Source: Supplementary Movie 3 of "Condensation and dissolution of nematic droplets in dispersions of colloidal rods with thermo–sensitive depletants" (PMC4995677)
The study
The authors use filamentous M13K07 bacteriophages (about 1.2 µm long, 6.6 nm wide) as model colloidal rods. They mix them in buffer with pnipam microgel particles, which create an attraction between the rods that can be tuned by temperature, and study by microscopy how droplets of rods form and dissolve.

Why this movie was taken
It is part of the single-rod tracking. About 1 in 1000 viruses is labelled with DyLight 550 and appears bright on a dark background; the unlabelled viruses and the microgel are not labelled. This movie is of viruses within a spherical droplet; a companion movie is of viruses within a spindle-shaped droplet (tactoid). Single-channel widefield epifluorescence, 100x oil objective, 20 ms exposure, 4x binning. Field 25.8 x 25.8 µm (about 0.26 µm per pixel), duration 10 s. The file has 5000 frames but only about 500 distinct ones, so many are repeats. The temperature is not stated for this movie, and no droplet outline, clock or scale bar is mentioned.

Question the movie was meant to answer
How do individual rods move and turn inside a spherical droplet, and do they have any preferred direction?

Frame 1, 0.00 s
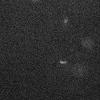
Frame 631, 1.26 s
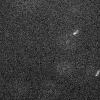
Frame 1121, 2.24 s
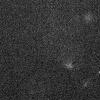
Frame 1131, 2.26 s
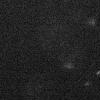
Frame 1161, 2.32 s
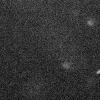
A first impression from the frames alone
The rods look crowded but unaligned, so the round droplet may be a dense isotropic liquid that precedes the nematic. Sharp phages show no shared axis. Same-frame pairs differ by about 45° on average, the value for random axes, even when less than 6 µm apart. Yet each rod steps about three times farther along its own length than across it, against about 1.4 times expected for a free rod, and it loses its axis only gradually. Together these favour rods hindered by neighbours without being aligned by them. Theory of rod-depletant mixtures allows a dense isotropic phase alongside a dilute one, possibly only transiently, for suitable depletant sizes. A round droplet of this kind could be a first condensation step, with alignment following later. Droplet membership is not visible, so rods in a semi-dilute surrounding remain an alternative.

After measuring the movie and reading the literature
Round virus droplet looks crowded but unaligned
Rod-shaped viruses in the movie of a round droplet point in all directions, yet in all 20 tracks long enough to test they slid lengthwise more than sideways, as expected in a crowded unaligned fluid, which the source paper already reports as the stage before aligned droplets form.

The limit first: the droplet edge is invisible in the main movie, its temperature is not given, and there is only one such movie. Membership of any rod in the droplet rests on the legend.

The first reader saw rods that share no axis yet move as if fenced in, and inferred a dense isotropic fluid on the way to a nematic. The observation holds and the inference is the source paper's main claim.

I fitted every labelled rod in the round-droplet and tactoid movies with one detector. Sharp rods in the round droplet have a 2D order parameter of 0.08; the tactoid gives 0.90, so the method sees alignment when it exists. Same-frame pairs differ by 44 deg (41-47). Pairs under 6 um also look random but come from only 14 track pairs. Two of 7 long tracks kept a partly fixed axis; the other 5 wandered.

Motion is not that of a free rod. One-step displacement along the rod exceeds that across it by 3.4 in rms (2.9-4.0), and all 20 tracks with at least five steps exceed the free value of 1.41. Using the starting or ending axis lowers the ratio to 2.5-2.7. Simulated free rods with defocus, blur and noise give 0.76-1.7; matching the data needs strong sideways hindrance and rotation about sixfold slower relative to sliding. The proposed refutation by timing or blur fails. The ratios do not depend on the clock, which is uncertain: two calibrations against the paper differ twofold, but both make the recording several times longer than 10 s (inference).

Labelled rods are about 200 times more frequent than outside the tactoid, 0.4 times as frequent as inside. This supports a dense phase but compares different samples. Both phase-contrast movies show round droplets becoming tactoids on cooling or the reverse on heating.

The paper settles the main point. It reports a virus-rich, non-birefringent sphere between 36.8 and 28.6 C that precedes the nematic, uses this movie for isotropic motion in Fig 5a, finds S near zero and draws two isotropic phases. Its polarised images show only tactoids, so the sphere's lack of birefringence is text alone.

What is left is motion along each rod's own axis, which the paper does not plot. Tube theory for entangled stiff rods predicts it. Whether rods or trapped microgel form the fence is untested; the authors believe microgel is still inside. The finding is correct but already published, so I score it low.

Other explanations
1. Free rods plus timing or blur artefact. FOR: the file clock is unreliable. AGAINST: free simulations give 0.76-1.7, the data 3.4, with 20 of 20 tracks above 1.41. Under 0.03.
2. Rods in the semi-dilute surroundings, not the droplet. FOR: no edge visible; 0.3 mg/mL is already above overlap (about 14 rods per L^3, my estimate). AGAINST: exterior detections 0.02 against 4.5 here, and the legend says 'within the spherical droplet'. A warmer background could hold more rods. About 0.07 for most of the field; some tracks may be outside.
3. Hindrance mainly from microgel. FOR: 30 mg/mL microgel about 100 nm wide near 32 C, which the authors believe remains in the droplet. AGAINST: nothing decisive in the pixels. A variant of the main reading; about 0.35 as the larger cause.
4. Nematic with several domains or seen end-on. FOR: only 14 close track pairs; 2 of 7 long tracks keep order near 0.6. AGAINST: mean axis memory reaches 0.00 by 10 steps, 5 of 7 long tracks wander widely, no birefringence reported. About 0.03.

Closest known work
Nearest: PMC4995677 (the source, opened): same droplet, same conclusion; only the body-frame split of displacement is left over. 
PMC5799238 (opened): simulations of entangled semiflexible filaments, recovering Doi's tube picture for stiff rods (slide along a tube, turn slowly). Same mechanism; no droplet, depletant or experiment. 
PMC9642361 (opened): cellulose nanocrystals with PEG; small homogeneous tactoids precede fingerprint ones, but no dense isotropic precursor in the passages read. 
PMC8879693 (abstract only): tracked DNA nanotubes reptating in F-actin. 
PMC7619265, PMC9120485, PMC12783262 (abstracts only): Pf4 or amyloid tactoids; no isotropic precursor in the abstract openings shown.

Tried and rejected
Repeated frames: none among successive kept frames, which does not bear out 500 distinct frames in blocks of ten; frames in between were not available. Display scaling: brightness flickers and the background rises; handled by local fits and per-frame noise thresholds. Wrong links: changing the gate from 4 to 8 pixels leaves the ratio at 3.2-3.6. Axis choice: starting or ending axis lowers the ratio to 2.5-2.7 but not to the free value. Exact D_par/D_perp: not fixed; matching simulations range from 20 to 100 and scatter by 0.2-0.7 in rms ratio. Positive control: tactoid rms 4.7 squares to about 22, below the paper's 28-37 in most tactoids, so the method probably underestimates. Clock: the two calibrations disagree twofold. Droplet edge in the mean image: none. Searches found no other isotropic-droplet tracking study.

